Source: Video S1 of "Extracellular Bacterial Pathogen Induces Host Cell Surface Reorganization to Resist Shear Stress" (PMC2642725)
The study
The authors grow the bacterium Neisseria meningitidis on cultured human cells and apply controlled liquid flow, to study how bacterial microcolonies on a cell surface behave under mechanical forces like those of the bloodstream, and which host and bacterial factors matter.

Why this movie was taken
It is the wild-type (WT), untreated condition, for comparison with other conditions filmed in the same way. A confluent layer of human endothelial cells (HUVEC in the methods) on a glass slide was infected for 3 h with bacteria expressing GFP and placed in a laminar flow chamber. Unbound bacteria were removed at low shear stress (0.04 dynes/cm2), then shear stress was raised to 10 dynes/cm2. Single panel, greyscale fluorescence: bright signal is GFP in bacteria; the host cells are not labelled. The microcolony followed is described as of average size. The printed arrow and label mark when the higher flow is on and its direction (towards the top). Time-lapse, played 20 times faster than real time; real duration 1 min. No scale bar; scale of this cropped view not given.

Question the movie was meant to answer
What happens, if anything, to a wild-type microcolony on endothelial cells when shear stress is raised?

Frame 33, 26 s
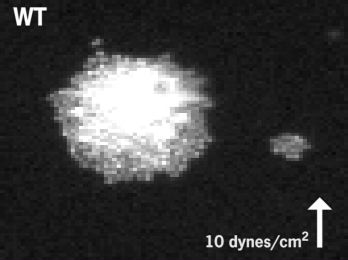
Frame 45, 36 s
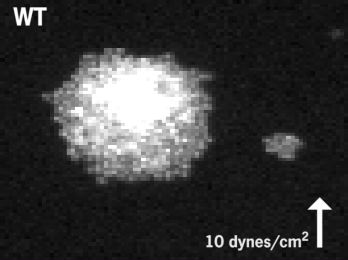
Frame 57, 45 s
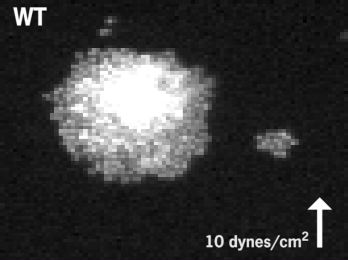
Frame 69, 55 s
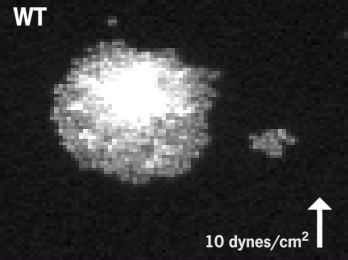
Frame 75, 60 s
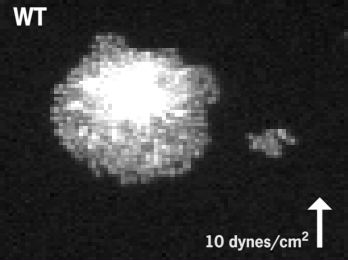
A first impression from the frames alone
Bacteria stand off downstream and then return against the flow, twice at the same place and at about the same distance. Seen: a speck holds off the rim from 19 to 24 s and drifts slightly further downstream. Between 24 and 26 s a similar speck is about two speck-widths closer, and it merges with the rim by 34 to 36 s. At 41 s another speck appears off nearly the same stretch of rim at a similar standoff. It holds until 55 s, then similar specks lie near the rim at 58 s and join a bulge by 60 s. Known: a free cell near the wall would leave the view almost at once at this shear, and retracting type IV pili reel bacteria in at roughly a micrometre per second. Inference: a hold-then-return cycle at a repeated distance suggests a tether of limited length that is loaded by drag and then wound in, so the colony may recover cells the flow pulls off. It may even be the same bacterium going out and back twice. The notes describe both returns, but not the repeated site and standoff. Alternatives are unrelated cells caught from the flow, or rim bacteria reaching outward.

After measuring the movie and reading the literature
Lone bacteria may rejoin a colony against flow
In one colony under strong liquid flow, two bacteria waited about five micrometres downstream and were followed by ones nearer the edge, as if rejoining; only snapshots exist, and ordinary clinging and crawling would explain it without a special tether.

Untested first: there is no pilT movie, no pilus label, no fast imaging and no second wild-type colony, so neither the cause nor the identity of any cell can be checked.

What is seen: in one meningococcal colony on endothelium at 10 dynes/cm2, two bright specks hold just downstream of the rim, and in 2 of 2 cases specks nearer the rim follow and then merge with it. The specks stand more than 15 SD above background. The file holds only 20 different pictures, so each return rests on two or three snapshots. Speck 1 sits about 5 um out for three pictures, then a speck is about 3 um nearer, then the rim has it (scale inferred). Speck 2 holds for seven pictures; then two specks lie near the rim, then a bulge.

Several measurements count against the first reader's tether. An extra speck lies between speck 2 and the rim in frame 57, next to where a rim tooth had stood, and two specks are present in frame 72, so cells may be moving outward as well as inward. The shared site and distance have a chance probability of 0.07-0.20. Holding still needs no large colony beside the cell: a far speck does so for 18 of 18 pictures here, and S3 has 13 held tracks, 8 of them upstream.

Other measurements count against my own reading. The far speck never approached the colony. In S3, 0 of 5 downstream held specks came back and 4 of 5 gaps widened, though that mutant colony was eroding. Both near-rim specks are downstream. An argument that rim growth shortened the gap is withdrawn: the step under speck 2 is mainly the extra cell joining.

The ordinary account still seems likeliest, about 60%. The paper states that single adherent bacteria resist high shear. Drag of about 5-20 pN is below pilus motor force. Speeds of 0.5-1.4 um/s, if identities hold, fit gonococcal crawling, and pili pull nearby cells into clusters (PMC4565587). Coincidental or outward-moving cells are about 25%, a colony tether about 12%.

The source paper reports no visible effect on wild-type colonies, and Figures 1, 2, 3, 7 and 8 do not show these events. What is left as new is small: two unproven rejoinings against flow in a single colony.

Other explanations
1. Colony-anchored tether, loaded by drag and wound in (first reader): about 12%. For: both near-rim specks are directly downstream, first gaps 4.7-5.9 um, both followed by nearer specks. Against: site and gap repeat only weakly (P 0.07-0.20), and held specks need no colony. A changing gap is NOT evidence against it: the rim step under speck 2 is mainly the extra speck joining, and a tether could be fixed deeper in the colony.

2. Unrelated cells, or rim bacteria moving outward, with no return: about 25%. For: rim tooth then mid-gap speck in frames 54-57, two specks in 72 after one in 69, downstream rim growth. Against: speck 1 is replaced by nearer specks in three ordered pictures, and rim mergers follow in 2 of 2 cases.

3. Same bacterium out and back twice: about 2%. No speck in frames 36-48; two cells in 57 and 72.

4. Artefact of focus or compression: about 1%. Frame 21 is defocused so speck 1's arrival is uncertain, but signals exceed 15 SD.

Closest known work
Nearest: PMC4565587 (opened, passages), gonococcus clustering. It cites Merz, So and Sheetz, where a cell brought near a cluster with optical tweezers was actively pulled in, and describes immobile cells that later move or are overrun by colonies. Same: a cell joins a cluster. Differs: glass or plastic, no flow. Left as new: only the setting, 2 apparent rejoinings against 1 Pa shear on endothelium, unproven.

PMC5142622 (opened, passages): gonococci crawl at about 1 um/s and gather into microcolonies, needing PilT; no flow.
PMC8132470 (opened, passages): model of pili pulling cells and colonies together; no flow.
PMC6787227 (opened, passages): model of upstream twitching and re-attachment for P. aeruginosa, best near 0.1 Pa; here 1 Pa.
PMC12393216 (opened, passages): Thermus moving upstream by type IV pili on glass.
PMC2642725 (source, opened): single meningococci resist shear.
PMC4195755 (opened, passages): pilus-number review, no standoff. PMC4625442 (opened; search words found only references). PMC2118360 not available. Ten searches used.

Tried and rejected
Splices: none out of order. Drift: colony registration shifts at most 0.5 px, a weak reference because saturated. Noise: over 15 SD. Strong site coincidence: P 0.07-0.20. Same cell twice: two cells in frames 57 and 72. Brightness as identity: specks too alike.

Withdrawn after a further test: that general rim growth shortens the gap and so argues against a tether. Also narrowed: 'many held specks' is now 3 in this movie and 13 tracks in S3, and the tracker's frame 57-69 link joins two specks merged by smoothing in frame 57, and it missed speck 2 in frames 51-54, which checks do show.

